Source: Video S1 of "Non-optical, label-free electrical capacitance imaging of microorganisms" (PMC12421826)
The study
The authors place live microbial samples in contact with a CMOS chip (512 × 256 electrodes, 10 µm pixels, 5.12 × 2.56 mm) that measures local electrical capacitance at each pixel, giving images without light or labels. Cells, extracellular material, air and aqueous media differ in dielectric properties.

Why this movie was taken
To follow a culture in which the chip forms one side wall of a liquid cuvette. Bacillus subtilis NCIB3610, which can form floating biofilms (pellicles), was added as exponential-phase cells (OD 0.2) in MSgg medium, in an incubator at about 32°C. The liquid-air interface was set at about the upper edge of the sensor. Left: side-view capacitance image, top of the sensor at depth 0; colour bar 200 fF (pale yellow) to about 475 fF (black). Right: mean capacitance of each pixel row against depth (0 to about 5.1 mm); the grey band is probably the standard deviation. Scans every 10 min; elapsed time is printed, 0 to 8 days 6 h.

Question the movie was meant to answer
How does capacitance vary with depth and position in the culture, and how does this change over time?

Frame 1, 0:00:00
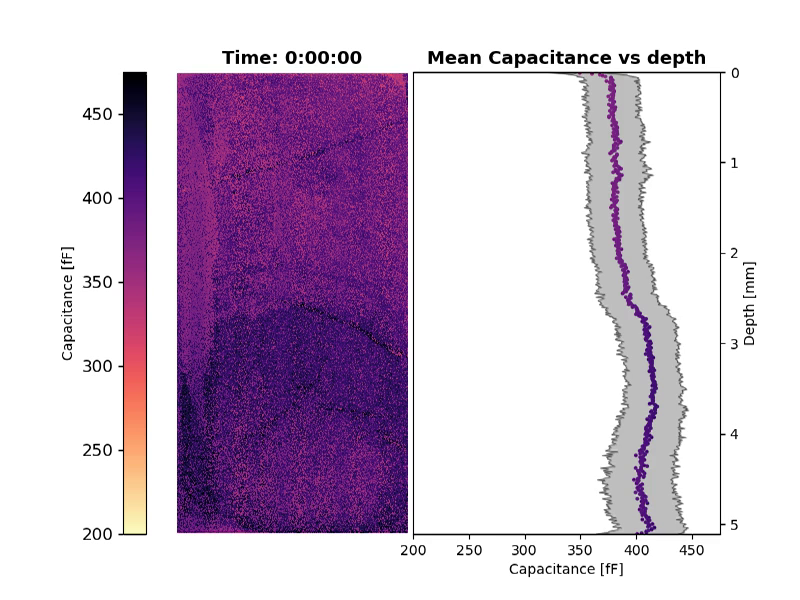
Bacillus subtilis NCIB3610 cells have just been suspended in MSgg, with one wall of their container reporting the capacitance of whatever lies within roughly micrometres of it. This wild strain swims and respires aerobically. In still liquid, dense cultures generally use up oxygen faster than it diffuses down from the air, so cells gather near the surface. There, many switch from motility to making matrix (exopolysaccharide, TasA fibres and the BslA hydrophobin), which binds them into a floating pellicle. Starved cells may later sporulate, lyse or sink. The experiment asks whether this layering, and any colonisation of the wall, appears as capacitance changing with depth over eight days.

For now, the culture shows no sign of a pellicle. Row means are about 380 fF in the upper half and 400–415 fF below about 2.7 mm, so medium probably wets nearly the whole sensor; only the uppermost rows dip, consistent with the nearby air interface. The deeper step is unlikely to be biological layering, because freshly added cells at OD 0.2 should be nearly evenly dispersed. Its sharp arcs, and the distinct strip along one side, more likely record how the liquid wetted the chip, or surface residue. They are the baseline for judging later changes.

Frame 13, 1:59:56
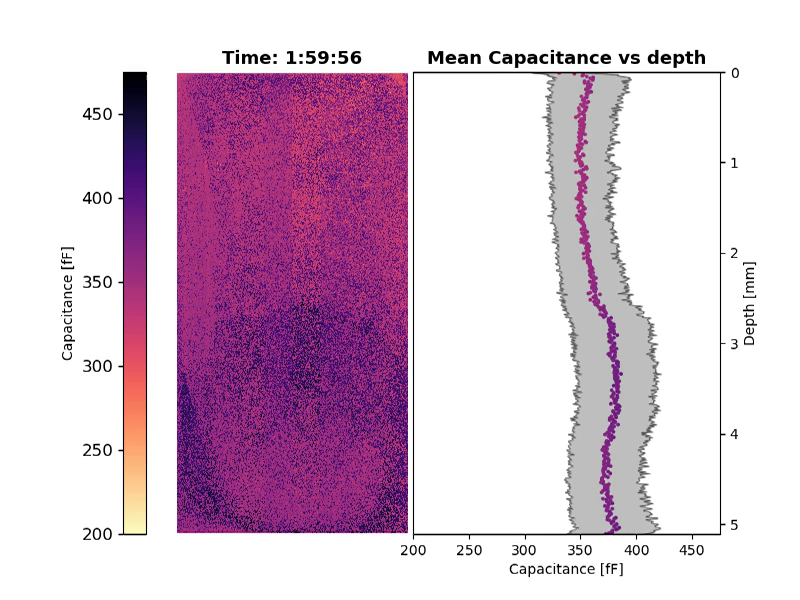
The culture has not yet layered itself by depth. Capacitance has fallen by about 30 fF almost everywhere, to roughly 350–360 fF in the upper half and 370–385 fF below, with the step near 2.7 mm preserved. Most of this drop came in the first hour, then it slowed. Dividing cells should produce an accelerating change, and at around OD 0.2 suspended bacteria fill well under 1% of the liquid, so growth in the bulk probably cannot explain it. More likely the chip surface is equilibrating: warming, ion exchange, electrode drift, or a thin film of adsorbed molecules and a few attached cells. These frames cannot separate those.

The thin arcs have largely faded while the broader step persists, supporting a wetting or residue origin for the arcs. The top few tenths of a millimetre now read slightly above the rows around 1 mm, but this difference is too small to call surface gathering. At two hours, no pellicle is evident; cells may be growing and consuming oxygen undetected.

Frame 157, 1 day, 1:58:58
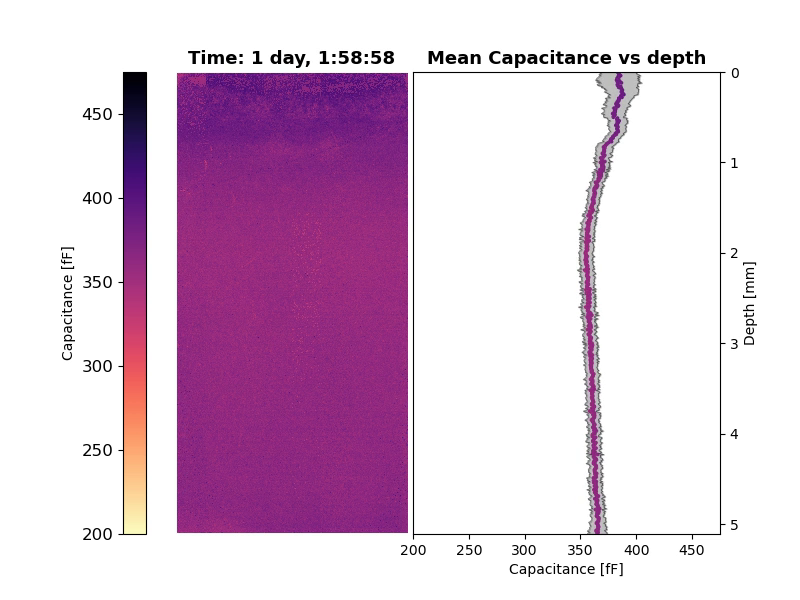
The culture has now layered itself beneath the air. Until about 5 hours capacitance kept falling nearly everywhere, to roughly 345–365 fF, as the chip surface settled. Between about 6 and 10 hours the top 0.5 mm began rising above the liquid below. By 14 hours it read near 400 fF, grading down to about 350 fF near 1.8 mm, and it peaked around 410 fF at 17–23 hours while deeper rows changed little. This timing and position fit growing cells drawing down oxygen, then gathering and respiring where air resupplies it. The graded zone is probably too thick to be pellicle alone; wall-attached cells or pH and ion changes from aerobic metabolism could contribute. In another cuvette study of this strain, a band of cells about 1 mm thick gathered beneath the thickening pellicle (PMC6499031).

The top layer grows patchier gradually while still high. It falls only after about 23 hours, reaching about 385 fF by 26 hours with a sharper lower edge near 0.7–0.8 mm. Matrix-bound biofilm may be replacing a diffuse cell layer against the wall, though partial detachment or a falling liquid level could also explain this. The original 2.7 mm step had largely flattened by 6 hours, before layering appeared, supporting a surface origin.

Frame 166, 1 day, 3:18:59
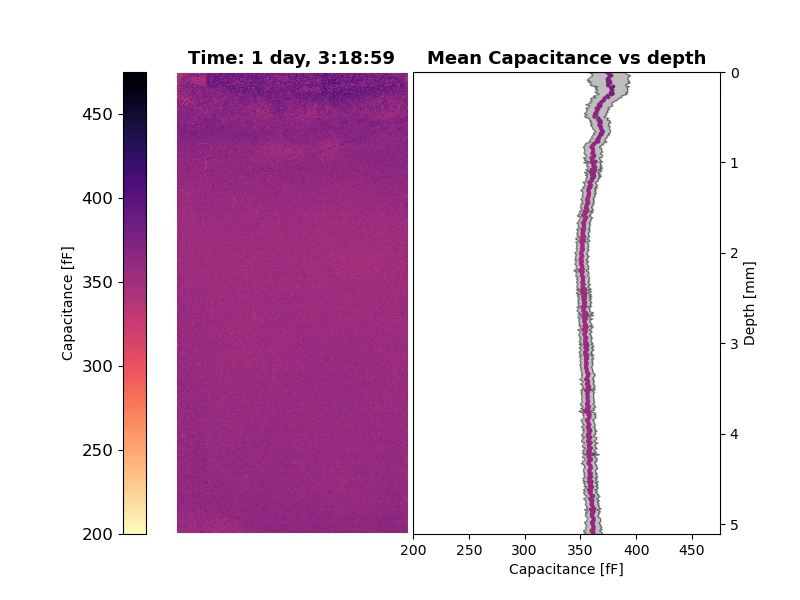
The surface-associated layer persists but has become more unevenly coupled to the wall. Capacitance at about 0.4–0.5 mm depth fell from roughly 380 to 365 fF, while the liquid below 2 mm lost only about 5 fF. This leaves a stronger band in the top 0.3 mm and a weaker one near 0.65 mm. Cells and matrix may be withdrawing or loosening from the wall between those bands, as a contracting or wrinkling biofilm could, but local chemical change would look similar.

The timing urges caution. Around 2:38–2:58 the whole culture dipped, by about 10–15 fF near the bottom and by 20–25 fF over much of the upper 2 mm, then largely recovered by 3:18. Bacteria cannot grow and die that fast at every depth, and the straight vertical boundary at 2:58 points to readout, perhaps with a brief temperature or handling disturbance. The new dip in the layer appeared with this episode and outlasted it, so a disturbance may have shifted the film, or recovery may be incomplete.

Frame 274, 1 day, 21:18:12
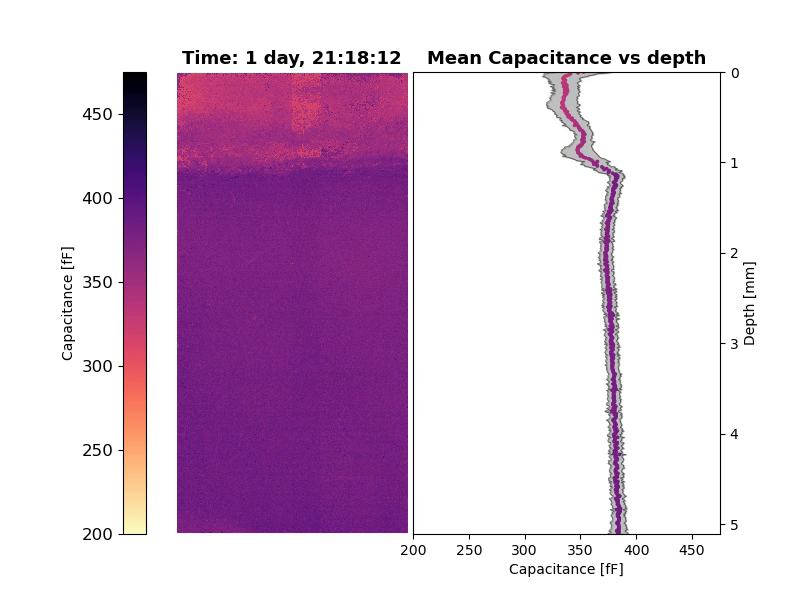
The wall zone nearest the air has reversed: once higher in capacitance than the liquid below, it is now clearly lower. The top 0.5 mm fell from about 375–380 fF to about 335 fF, mostly between 6:38 and 18:38, then levelled off. Below about 1.1 mm, capacitance rose by roughly 20–30 fF. That uniform rise is probably partly drift or changing medium chemistry.

The lower edge stayed near 1.1 mm from about 6:38 while its contrast grew. This fits a biofilm maturing in place, with packed cells and matrix displacing water and mobile ions at the wall. A continuously falling waterline should have moved the edge, but film drying on the wall after an earlier drop, or trapped gas, remains possible. Straight-edged blocks within the zone are probably readout.

High capacitance therefore cannot simply mean more biomass, as my earlier reading implied; the first rise may have reflected ions or surface charge around active cells.

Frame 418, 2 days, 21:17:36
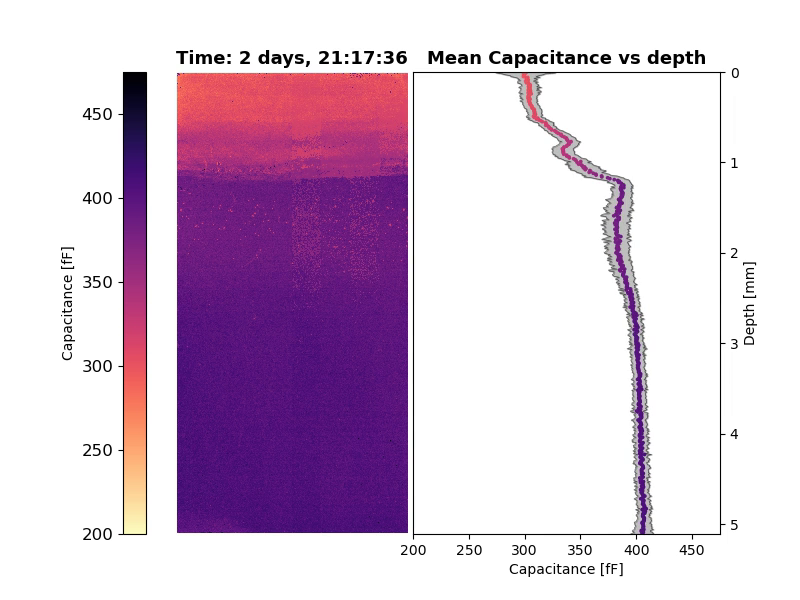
The film near the air keeps maturing or losing water, and small clusters have probably been settling on the wall beneath it. Capacitance in the top 0.5 mm fell steadily from about 335 to 303 fF and became more uniform, while 0.7–0.9 mm stayed near 335–350 fF, so the zone now has two tiers. Denser matrix and cells could cause this, but so could film drying above a receding waterline. The main edge deepened only slightly, to about 1.2 mm.

From about 8:00, low-capacitance specks emerge one by one at roughly 1.3–2.2 mm. They keep fixed positions and roughly double in number between 13:00 and 21:00. A slow, cumulative rise like this fits clusters attaching by local growth or from shed material; trapped gas is also possible. Mean capacitance there hardly responds, holding near 395–404 fF over the last few hours.

In the latest scan it falls abruptly to about 386 fF, grading back to normal by about 3 mm, together with dense speckle inside straight-edged vertical bands. That happened within about 20 minutes, far too fast for colonisation, so readout or a brief disturbance of the liquid is likelier, and speckle inside the bands is not a cell count.

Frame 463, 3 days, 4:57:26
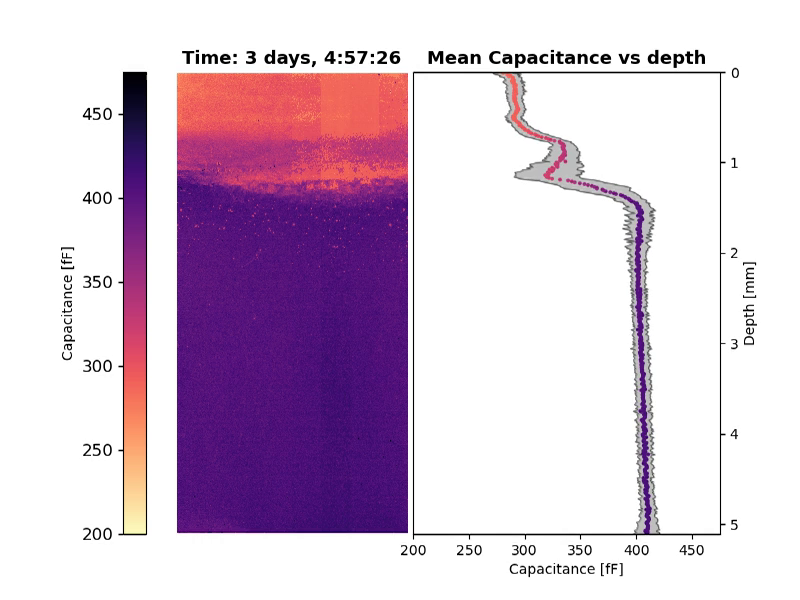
The film's lower margin has begun to reorganise after holding near 1.1–1.2 mm for over a day. Low-capacitance patches appear along it by 3:37. By 4:57 they have joined into a band averaging about 320 fF near 1.15 mm, and the transition to liquid reaches about 1.4–1.5 mm. The edge sags over much of the sensor but stays near 1.1 mm at one side, so this is not a level waterline falling. Such a fast, lopsided advance suggests biofilm slumping, folding or being pressed against the wall more than growth alone. Air or gas working in behind the film, or a tilted meniscus, could look the same.

A disturbance of the whole culture came just before. At 1:17 the top 0.5 mm rose by about 25 fF for a short time, and by 1:57 the liquid had lost about 10–15 fF at every depth, recovering only by 3:17. Cooling, condensation or handling could do both, and may have loosened the film, though the order of events does not prove it.

Below the margin, scattered specks persist at 1.3–2 mm, as attached clusters would, while mean capacitance there is back near 400 fF, so they cover little of the wall.

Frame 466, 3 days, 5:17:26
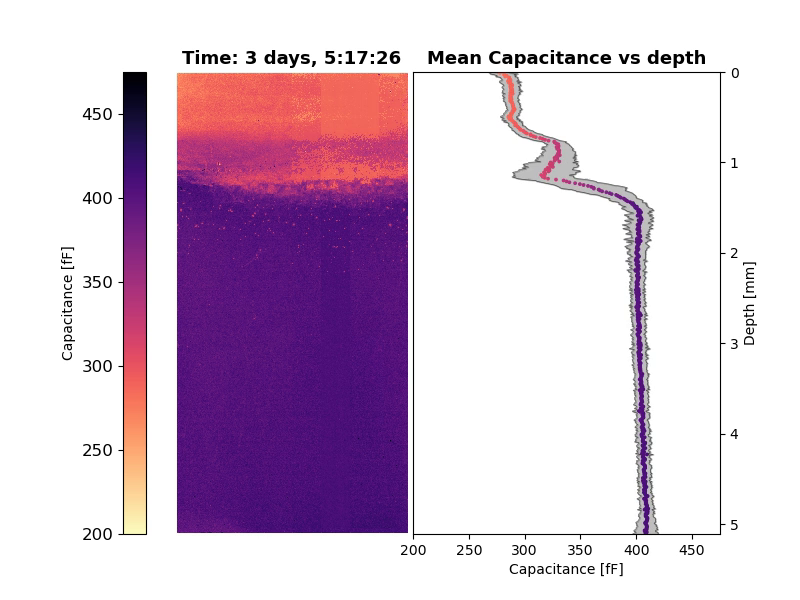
The reorganised lower margin of the film has stayed in place over these 20 minutes, with no clear further advance. The low-capacitance band near 1.15 mm still averages about 315–320 fF, and the margin keeps its lopsided shape, sagging over most of the sensor but remaining higher at one side. The transition to liquid still ends near 1.5 mm. The film zone reads perhaps 3–5 fF lower than before, too little over two scans to count as growth or drying.

This persistence argues against a one-scan readout fault and suggests that material, or trapped gas, now sits stably against the wall. A film that slumped or folded and was then held by its matrix would behave this way, but so would a pinned, tilted meniscus. The specks below the margin also persist, as attached clusters would, while the deeper liquid stays near 400–410 fF, so the change remains confined to the film's margin.

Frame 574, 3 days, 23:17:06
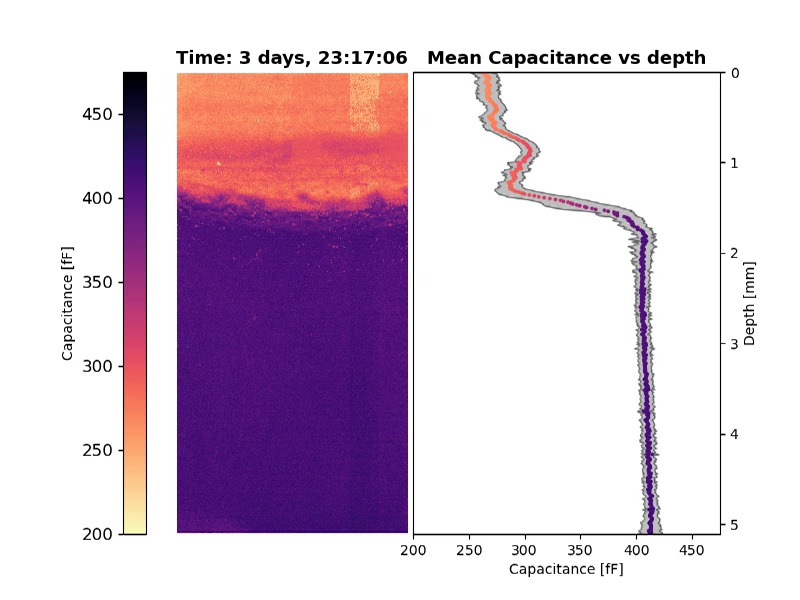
The film against the wall is advancing into the liquid again, now as a slow creep instead of the earlier fast sag. Its capacitance minimum moved from about 1.15 to 1.3 mm and the transition's end from 1.5 to 1.75 mm, roughly 10 µm per hour. The side that had lagged has largely caught up, and variation within the film has narrowed. Material is therefore probably filling in along the margin, as growth, matrix deposition or further sagging could do. The lobed, graded edge suits biofilm better than a bare waterline, but evaporation could lower a pellicle at this speed.

Above the margin, capacitance fell by about 20 fF in the top 0.5 mm and 25 fF near 0.85 mm, consistent with continued compaction or drying. Deeper liquid stays at 405–420 fF, so overall drift cannot explain this fall. Some specks keep their positions beneath the margin, supporting attachment, although they hardly expand and the margin is overtaking the nearest ones. The liquid just beneath the margin dips by about 10–30 fF at 5:37, 11:17, 15:37 and 20:17 and recovers within two or three scans each time. Such repeated, short dips are too transient for colonisation.

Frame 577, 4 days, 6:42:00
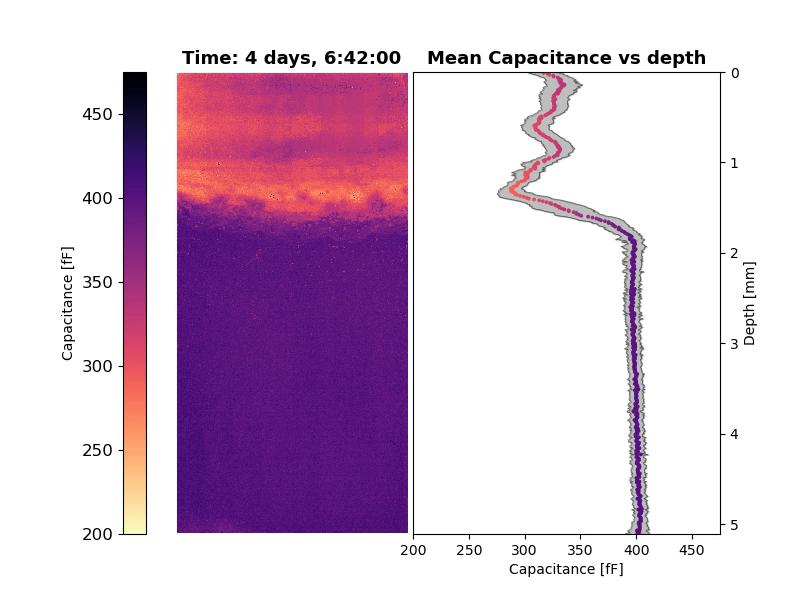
The film nearest the air has partly regained high capacitance, most likely by taking up water or ions, while its lower margin has kept creeping. The top 0.4 mm rose from about 267 to 325–335 fF and the 0.85 mm band from 305 to 332 fF, unevenly across the wall. The minimum near 1.33 mm stayed near 290 fF. Deeper liquid fell by only about 8–10 fF, so no single offset or gain change explains all three.

The margin keeps its lobes, suggesting attached matrix survived the change. Its midpoint has moved down by about 0.08–0.1 mm right across the sensor, at a pace close to the day-3 creep, and its transition now ends near 1.85 mm.

The scans skip about seven hours and resume on a shifted schedule, so the speed of the upper film's rise is unknown, and an interruption, handling or added liquid could have rewetted the film. New cell growth alone is unlikely to restore the signal this way. The reversal favours water loss over irreversible compaction for much of the earlier decline, though partial detachment, letting liquid in behind the film, remains possible.

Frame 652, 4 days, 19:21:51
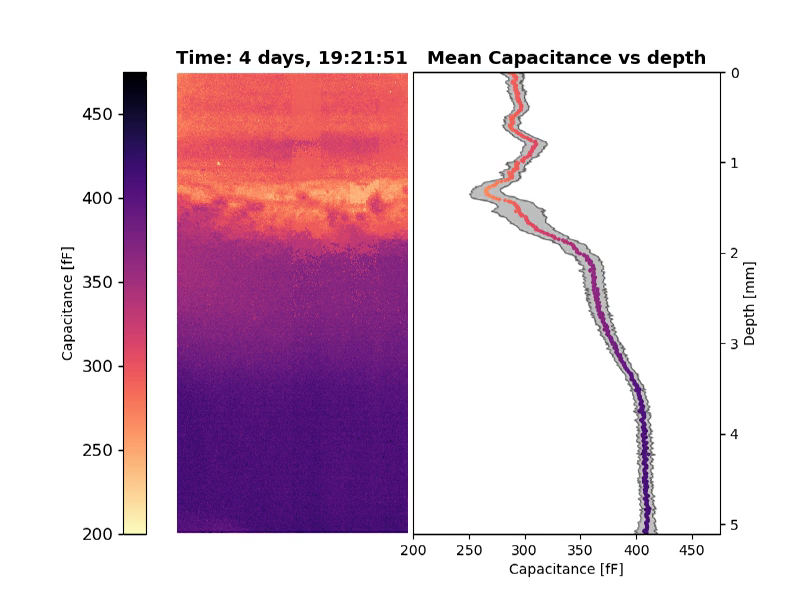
The film is filling in along its lower margin while the layer above loses most of the water or ions it had regained. Between 1.5 and 1.7 mm, capacitance falls by roughly 40–65 fF, unevenly across the wall, and the transition to liquid reaches about 1.9–1.95 mm by 17:01. The margin's midpoint gains about 0.12 mm in the first four to five hours, nearly halts until about 16:00, then moves again, so the film advances in pulses. Fixed higher-capacitance notches become enclosed, as liquid pockets would if matrix, cells or sagging film closed around them. A smoothly falling waterline fits less well, though trapped gas could contribute.

The top 0.4 mm falls from 325–335 to about 297 fF in two hours, then more slowly to 262 fF. This supports the last note's brief rewetting. It then jumps to about 290 fF in the 19:21 scan.

Liquid at 2–2.5 mm drops to about 380 fF at 10:41 and again at 13:01, recovering in between, then drops to about 360 fF at 19:21, while liquid below 3.5 mm stays near 400–410 fF. Separate dips that each last a scan or two cannot be growth; chemical stratification with mixing, a thermal disturbance or readout could cause them. The upper film's jump falls in the same scan as the deepest dip, so they may share a cause. The blocky edge near 2.05 mm in that scan may not be real advance.

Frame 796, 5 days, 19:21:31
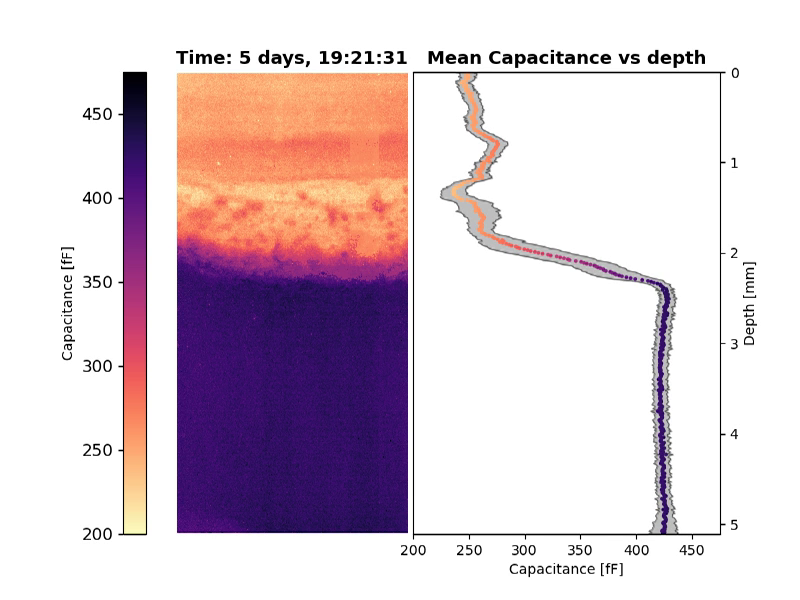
The film keeps extending down the wall and filling in behind its advancing margin. Between 23:21 and 19:21 the transition's midpoint moves from about 1.8 to 2.05 mm, which averages about 12 µm per hour, close to the day-3 creep. The pace is uneven, however: the margin barely moves until about 6:00, creeps slowly until about 16:00, then covers nearly half the distance in the last three to four hours. A pellicle edge or contact line that pins to the wall and then slips would move this way; continuous growth at the edge fits less well. Capacitance at 1.6–1.75 mm falls to about 260–265 fF, while small higher-capacitance spots keep their places, as liquid or poorly packed pockets trapped in matrix would. In the final burst an intermediate layer of about 300–390 fF appears at 2.0–2.3 mm, perhaps newly deposited or loosely attached biofilm. One side still lags, so any falling pellicle is probably tilted.

The low reading at 2–3.5 mm had vanished by 20:02 on day 4, along with the upper film's rebound, so neither was lasting colonisation or rewetting; a shared disturbance or readout is likelier. The upper film then loses only about 10 fF more, as though compaction or drying were nearly complete. The liquid's slow rise from about 410 to 425 fF could reflect evaporation concentrating ions, or drift.

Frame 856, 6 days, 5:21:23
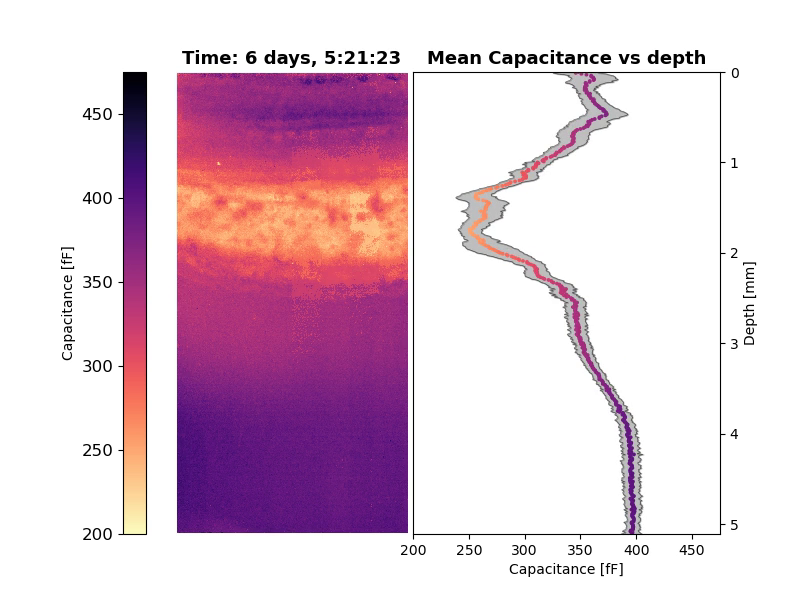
The film nearest the air is taking up water or ions again, while the whole culture passes through a large disturbance. At 23:01 the entire upper film steps up by about 30 fF, then sinks back. From about 1:20 a second rise spreads from the top down: it passes 0.1 mm by 1:41, 0.5 mm by about 2:41 and 1.1 mm by about 4:20, roughly 0.4 mm per hour, and by 5:21 the top 0.5 mm reads 355–372 fF. Liquid entering from above, such as condensation soaking into matrix or seeping behind it, would fit; so would progressive peeling.

The liquid moves the other way. Between 1:41 and 2:41 it falls from about 420 to 385–390 fF at all depths and stays there, and the film at 1.3–1.9 mm falls with it, from about 255 to 230 fF, with its pockets in place. Growth cannot do this; cooling is one possible shared cause, since it could lower electrode capacitance and also condense water on the upper wall. In the last scan the lower film is back near 260 fF, so it shows no top-down rewetting and is probably denser, better sealed or harder to wet.

In that same scan liquid at 2.4–3.2 mm drops further, to about 350 fF, versus about 397 fF near the bottom. This blurs the film's margin, so no real advance is clear. A similar pairing with upper-film rise late on day 4 reversed. The last note's suggestion that drying or compaction was nearly complete now looks premature: this state is reversible.

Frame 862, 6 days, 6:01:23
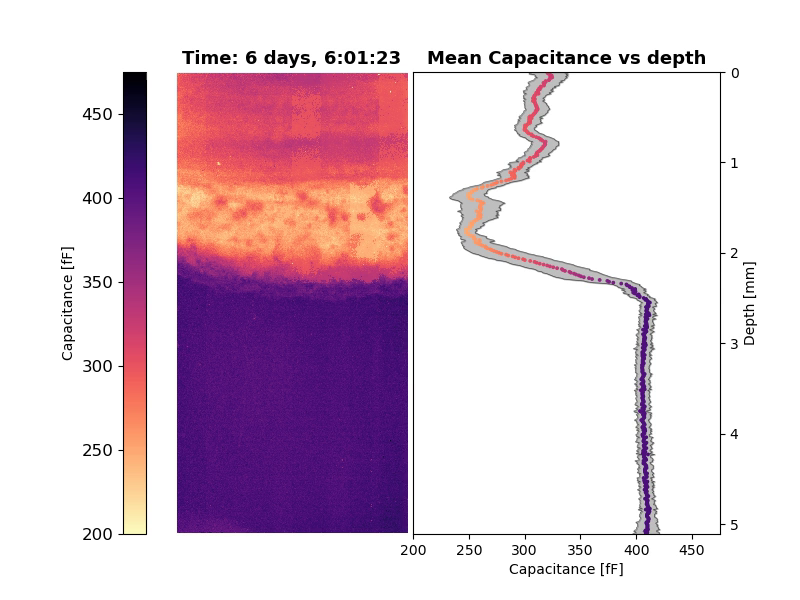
The upper film is losing the water or ions it had just gained, while the liquid beneath returns to its usual state. Liquid at 2.4–3.2 mm jumps from about 350 to 415 fF within 20 minutes, far too fast for cells to grow or clear from the wall. Mixing of a chemically distinct layer, or the end of a thermal or readout disturbance, is likelier. The upper film declines in sequence: the top rows drop first, then 0.4–0.8 mm falls to about 300–318 fF, as renewed evaporation from the air side could cause. A global rise and fall of about 15 fF accounts for only part of this. The quick reversal weakens the last note's suggestion of progressive peeling.

The lower film again reads 250–260 fF with its pockets in place, so attached matrix probably survived intact. With contrast restored, its margin is centred near 2.15 mm, with a fainter fringe to 2.5 mm, suggesting slow creep and loose attachment rather than sudden advance.

